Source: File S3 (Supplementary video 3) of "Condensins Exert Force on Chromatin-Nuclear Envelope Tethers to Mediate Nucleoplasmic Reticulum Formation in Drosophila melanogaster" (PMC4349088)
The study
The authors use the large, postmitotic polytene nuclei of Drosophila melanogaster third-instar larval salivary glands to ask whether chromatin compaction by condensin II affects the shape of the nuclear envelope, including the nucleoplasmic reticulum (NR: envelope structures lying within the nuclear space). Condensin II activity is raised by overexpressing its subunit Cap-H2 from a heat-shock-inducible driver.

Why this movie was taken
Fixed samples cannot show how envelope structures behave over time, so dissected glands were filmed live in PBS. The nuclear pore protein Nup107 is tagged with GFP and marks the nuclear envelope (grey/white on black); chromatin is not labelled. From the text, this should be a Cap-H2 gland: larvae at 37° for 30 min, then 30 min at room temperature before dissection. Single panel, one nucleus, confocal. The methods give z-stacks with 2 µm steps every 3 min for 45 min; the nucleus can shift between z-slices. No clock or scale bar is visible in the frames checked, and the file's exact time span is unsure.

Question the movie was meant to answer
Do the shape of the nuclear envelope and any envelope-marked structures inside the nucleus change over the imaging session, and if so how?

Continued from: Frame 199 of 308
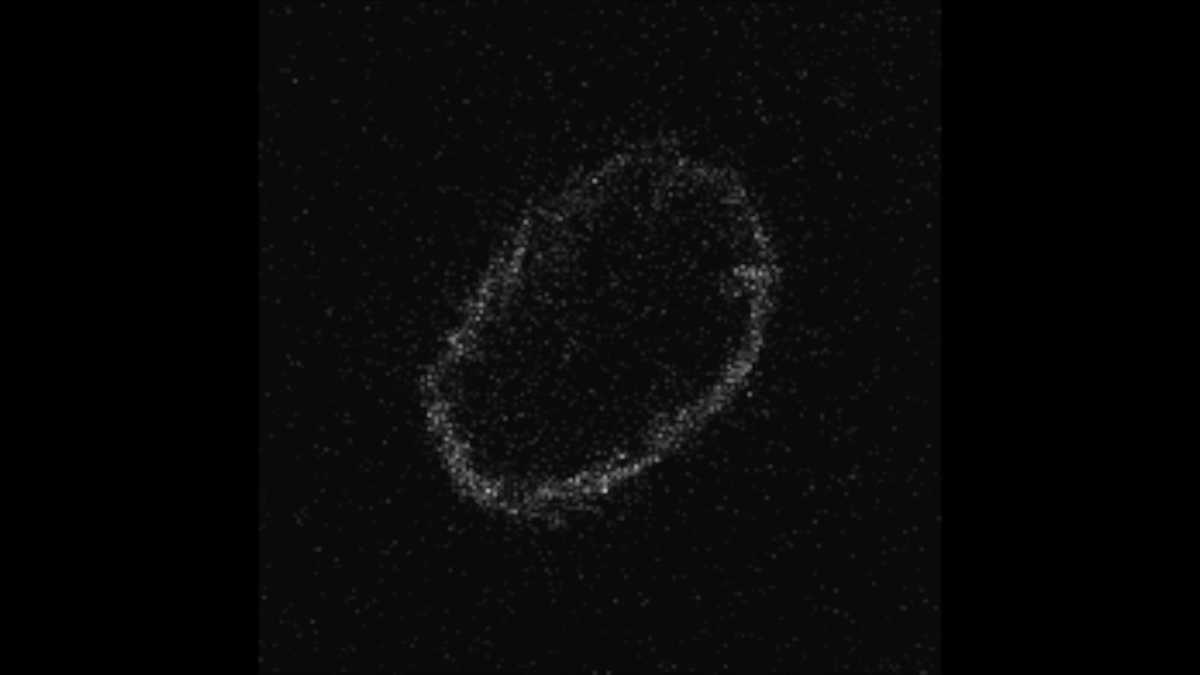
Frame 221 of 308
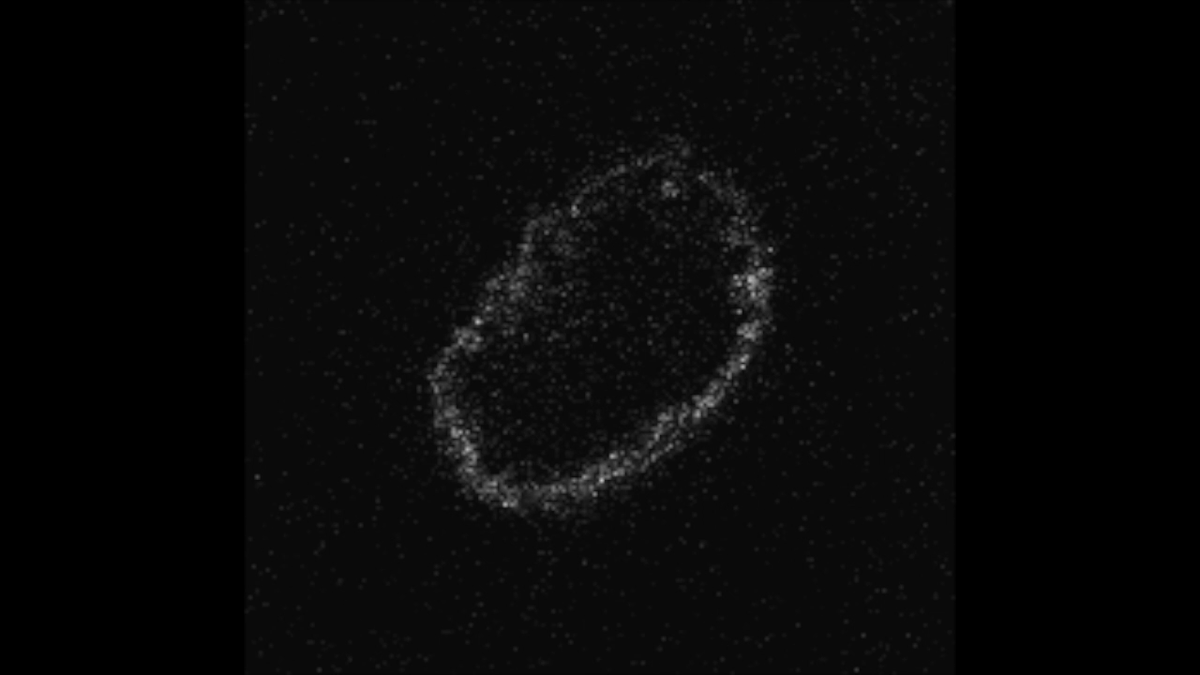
The envelope is now more irregular around much of its circumference. The flank opposite the long one, nearly straight before, is scalloped: it steps inward below a sharper corner, carries a bright clump at the lower bend, and has diffuse Nup107 signal behind it. The notch near this bend has been present in some form for several views and the flank's concavity is now deeper, which would fit a lasting weak or chromatin-tethered patch.

The original pocket has become a compact patch pressed against the rim, with a smaller thickening beside it, so it continues to flatten toward the surface instead of extending inward. The long flank splits into two close, parallel layers, as a shallow fold seen edge-on would. A small spot just inside a gap in the rim at the nearby pole could be the tip of another fold.

The Nup107 rim is now about twice as bright as at the start over an unchanged background, consistent with pore-bearing membrane crowding as the envelope creases, although depth in the gland could also alter it. The profile is about 8–10% smaller in area than in the last view, but such step changes have alternated with focal level, so shrinkage is not established. Condensin-driven tension could crease several sites together, but this remains an inference.

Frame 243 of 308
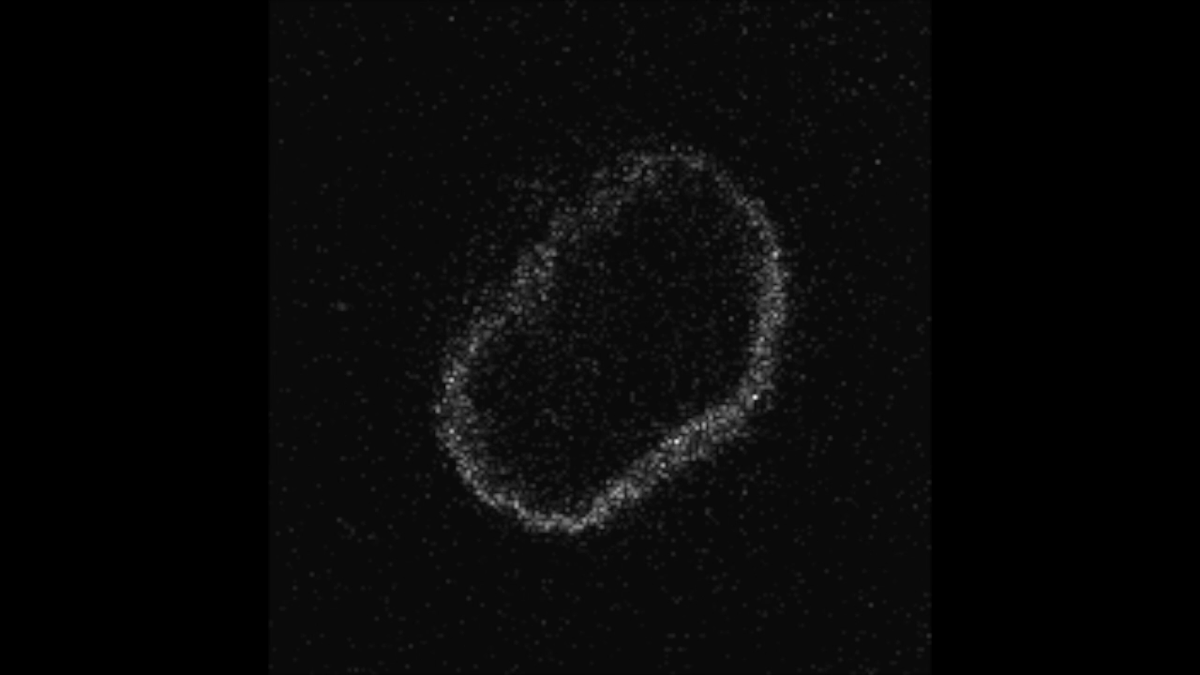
The nucleus has become waisted, with its envelope bending inward on both long sides while the internal folds disappear from view. The long flank is now flat to shallowly concave between a blunt corner toward the pocket side and the rounded opposite end. Its two Nup107-marked layers have merged into one broad band, probably envelope sloping through the section. The facing flank remains concave and is diffuse, without its earlier clumps and scalloped steps.

For the first time the original pocket is not visible: the rim there is smooth, continuous and bright, and the nearby inner spot is gone. It had already changed from a standing loop to a spur and then a patch pressed against the rim, so its membrane may have opened out into the surface envelope. This view alone cannot exclude that it left the section.

Compacting chromatin tethered to both flanks could draw in the waist, and continued concavity on the facing flank favours a real weak or tethered region. Osmotic buckling, or a tilted section, remains possible. The section is about 13% larger in area than the last one, probably a return to a more equatorial level, so overall shrinkage is again unsupported in this step.

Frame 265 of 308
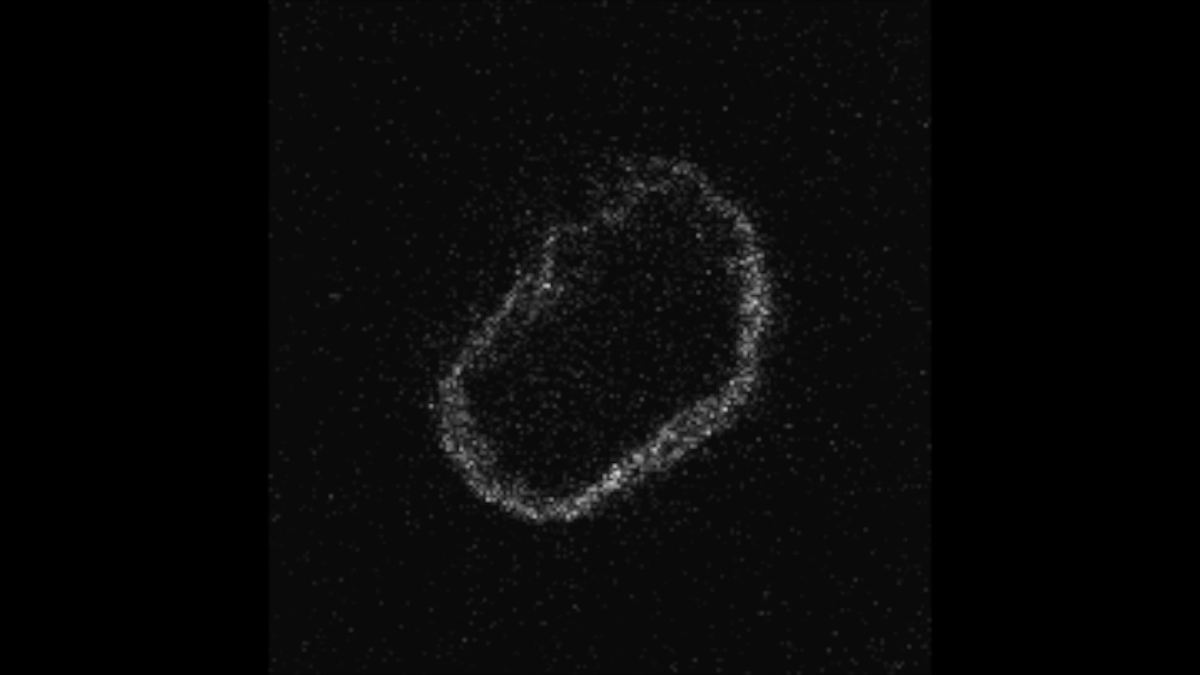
The envelope is creasing at mid-length on the flank facing the long one, where the shallow concavity has become a sharp step. Nup107 now marks a thin, well-defined rim that reaches a kink, where a short spur with a bright spot angles inward and a fainter second layer trails back beneath it. A denser patch lay here in the previous diffuse rim, and a step was present on this flank one view before that, so a real fold probably already existed and is now deeper or better sectioned. Inward pull by tethered, compacting chromatin would sharpen such a dip, but so would lamina buckling, and the crisper rim suggests the focal level has changed.

The other side is straighter, with its two layers partly separated again and a bright clump toward the opposite end. The original pocket has not returned, even though this section resembles the one in which it was last seen; that weakens, without excluding, the idea that it merely left the plane. The profile is 9–10% smaller than the last, within the fluctuation between levels, but its width is the least yet measured, 5–8% below early views of similar section size.

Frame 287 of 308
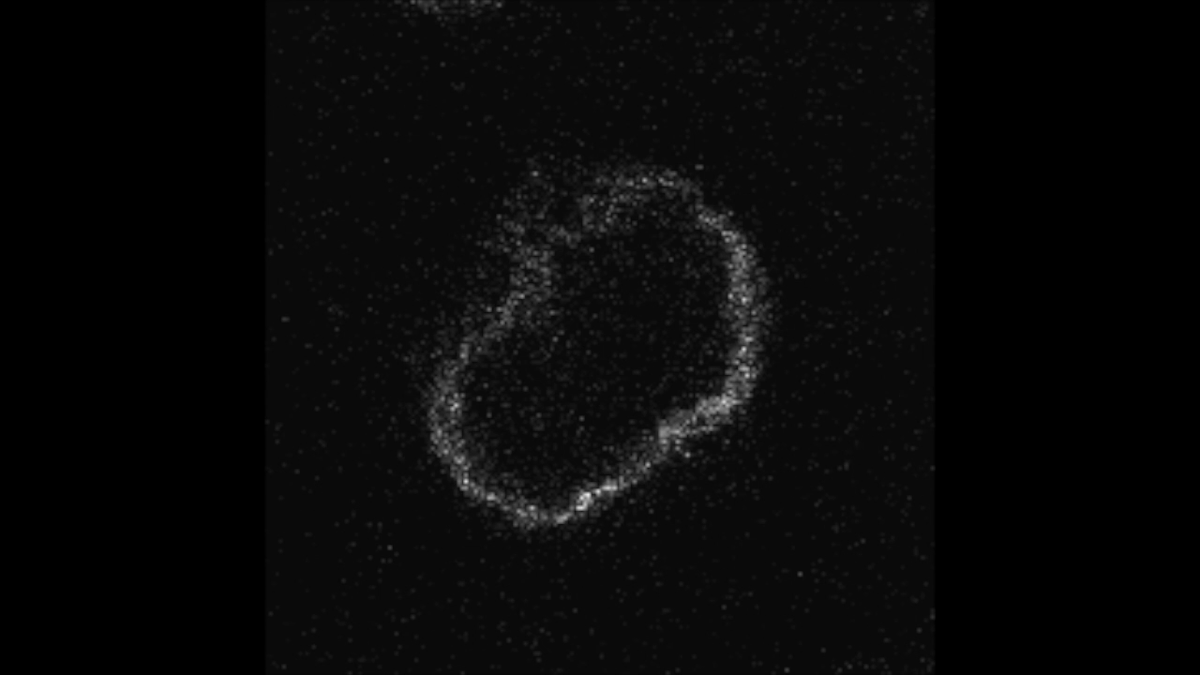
The envelope is waisted again, now with a distinct inward angle on the long flank, where Nup107 marks a bright cusp at mid-length instead of two nearly straight layers. Concavity has been seen here in many views, which suggests a locally weak or chromatin-tethered stretch of envelope, and the cusp is what pull on a small anchored patch would produce. The bright clump toward the opposite end persists beside a smaller kink.

On the facing flank the indentation persists, but its thin rim and spur have blurred into a broad band. Diffuse signal now lies outside the notch, probably envelope bulging above or below the section around a real dip. Indentations on both sides fit compaction drawing in tethered membrane, though osmotic buckling would look similar. Signal that is probably a neighbouring nucleus has entered the field edge, so the gland or focal level shifted in this single step. The original pocket is still not visible.

Section area has changed by only a few per cent since the last view, but it is about 12–16% below the first, with most of the loss in width and little in length. The rim signal is about 2.5 times that at the start, on a nearly unchanged background.

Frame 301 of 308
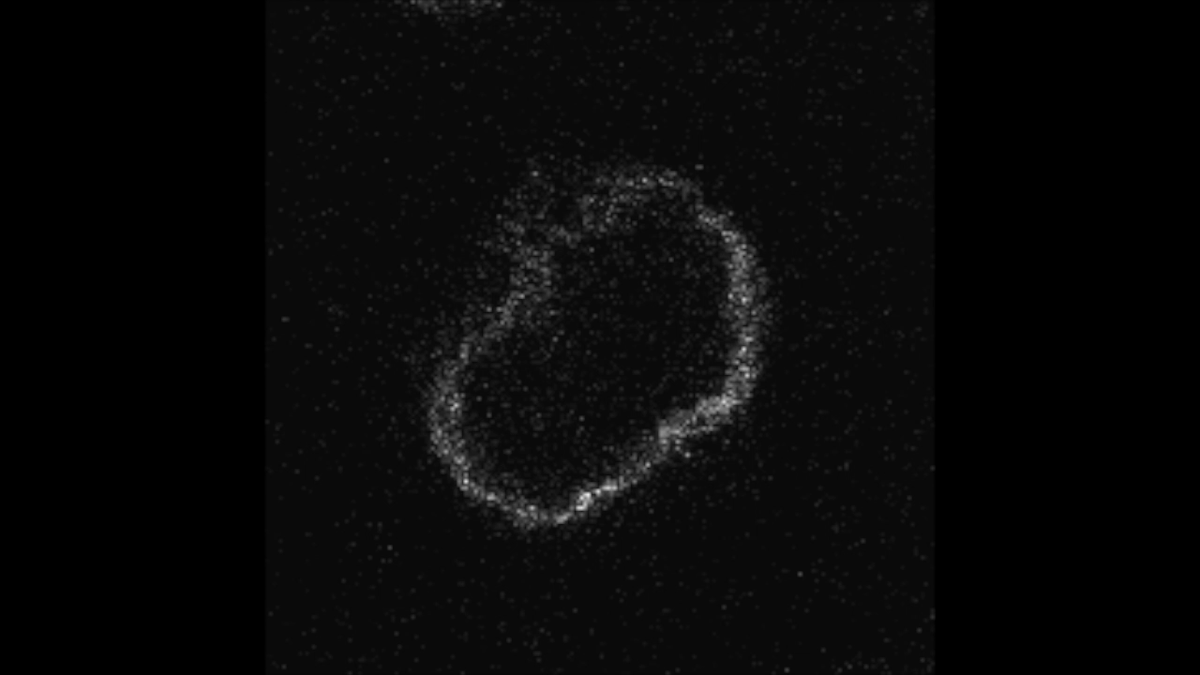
The nucleus shows no new change. Its waist, the Nup107-marked cusp on the long flank and the blurred notch facing it are all the same, and even the background speckle matches, so this is the same acquisition held on screen. It therefore cannot show that the envelope has settled into this shape.

Across the session, the envelope went from a mostly even ovoid with one internal pocket to a narrower, waisted outline indented on both long sides. Early step-to-step differences mostly alternated between two section levels, with little change within each. Later changes outlasted that alternation: the facing flank, convex at first, stayed concave from mid-session and deepened overall, the pocket flattened against the rim and was lost, and the Nup107 rim brightened about 2.5-fold. Condensin II compaction pulling on tethered chromatin could probably produce this, but chromatin is unlabelled and there is no control nucleus here. Tilt, osmotic stress in PBS and heat shock therefore remain open, and steady growth of nucleoplasmic reticulum is not shown.

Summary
Polytene chromosomes fill this salivary gland nucleus and contact its envelope at many sites; tracing and modelling suggest about 48 preferred attachments (PMC3961273). Condensin II compaction could therefore pull the lamina-backed envelope inward. Nup107-GFP shows only the pore-bearing membrane, so forces are inferred. The movie holds 14 distinct images; if each is one 3-minute time point, they span about 39 minutes.

At the start (frame 1), the envelope was a mostly even ovoid with one membrane structure inside one end. At about 12 minutes (frame 89), Nup107 outlined this as a hollow loop against the rim, probably a surface infolding. Until about 18 minutes (frame 133), successive views alternated between a larger and a smaller section, roughly 10% apart in area, with little change within each; most apparent folding and unfolding then was focal. From about 21 minutes (frame 155), the flank facing the long one was concave and stayed so, deepening overall, while the long flank was often shallowly concave. The pocket flattened to a spur and then a patch on the rim (199, 221). By about 33 minutes (frame 243), the nucleus was waisted and the pocket gone from view. At about 39 minutes (frame 287, repeated in 301), both flanks were indented, the long one at a bright cusp. Rim signal had risen about 2.5-fold over a nearly unchanged background, and section area had fallen 12–16%, almost entirely in width.

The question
The movie answers this largely for shape, though not for cause. The envelope's outline in the imaged section changed from a fairly smooth ovoid (frame 1) to one indented on the facing flank (frame 155), then waisted (243) and sharply indented on both sides (287 and 301). The early changes fluctuated with section level, but the later indentation, narrowing and brightening were a net trend across levels. The internal structure was present from the start, varied between hook, loop and patch (1, 89, 155, 221), flattened toward the surface, and was not visible from 243 onward. Small additional folds were transient or uncertain, so growth of nucleoplasmic reticulum is not demonstrated. Tilt or drift could explain part of the narrowing and the pocket's loss, and one section cannot establish loss of volume. Without labelled chromatin or an identified control nucleus, the movie cannot assign the deformation to condensin II.

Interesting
First, the pocket flattened against the rim and disappeared as the waist appeared (frames 177 to 243), and it was still absent at 265, in a section resembling the one where it was last seen (221). Its membrane may have been drawn back into the surface, making infoldings a reserve of envelope area. Confidence is low to moderate, because it may have left the section. Finer z-stacks with a membrane label, measuring total envelope area over time, would test this.

Second, the rim brightened as the outline narrowed and buckled. Pores already present could crowd as the surface area shrinks or folds, since pore scaffolds turn over slowly in other cells; a shallower depth or a more oblique section could also raise the signal. In a companion movie (File S1), the nucleus crumpled with about 38% less section area and a similar brightening, while in File S2 a nucleus grew about 14% and dimmed. Neither is labelled as to treatment. Confidence is high for the brightening and low for its cause. Total Nup107 signal summed through complete z-stacks would separate crowding from sectioning.

Third, the indentations lay roughly opposite each other, leaving two lobes. Chromatin spanning the nucleus could pull both sides, or the cytoskeleton or osmotic change could deform it from outside. Confidence is low to moderate. Heat-shocked controls without Cap-H2 overexpression, isotonic culture medium, laser cutting of chromatin beside the dip, and actin or microtubule disruption would separate these.

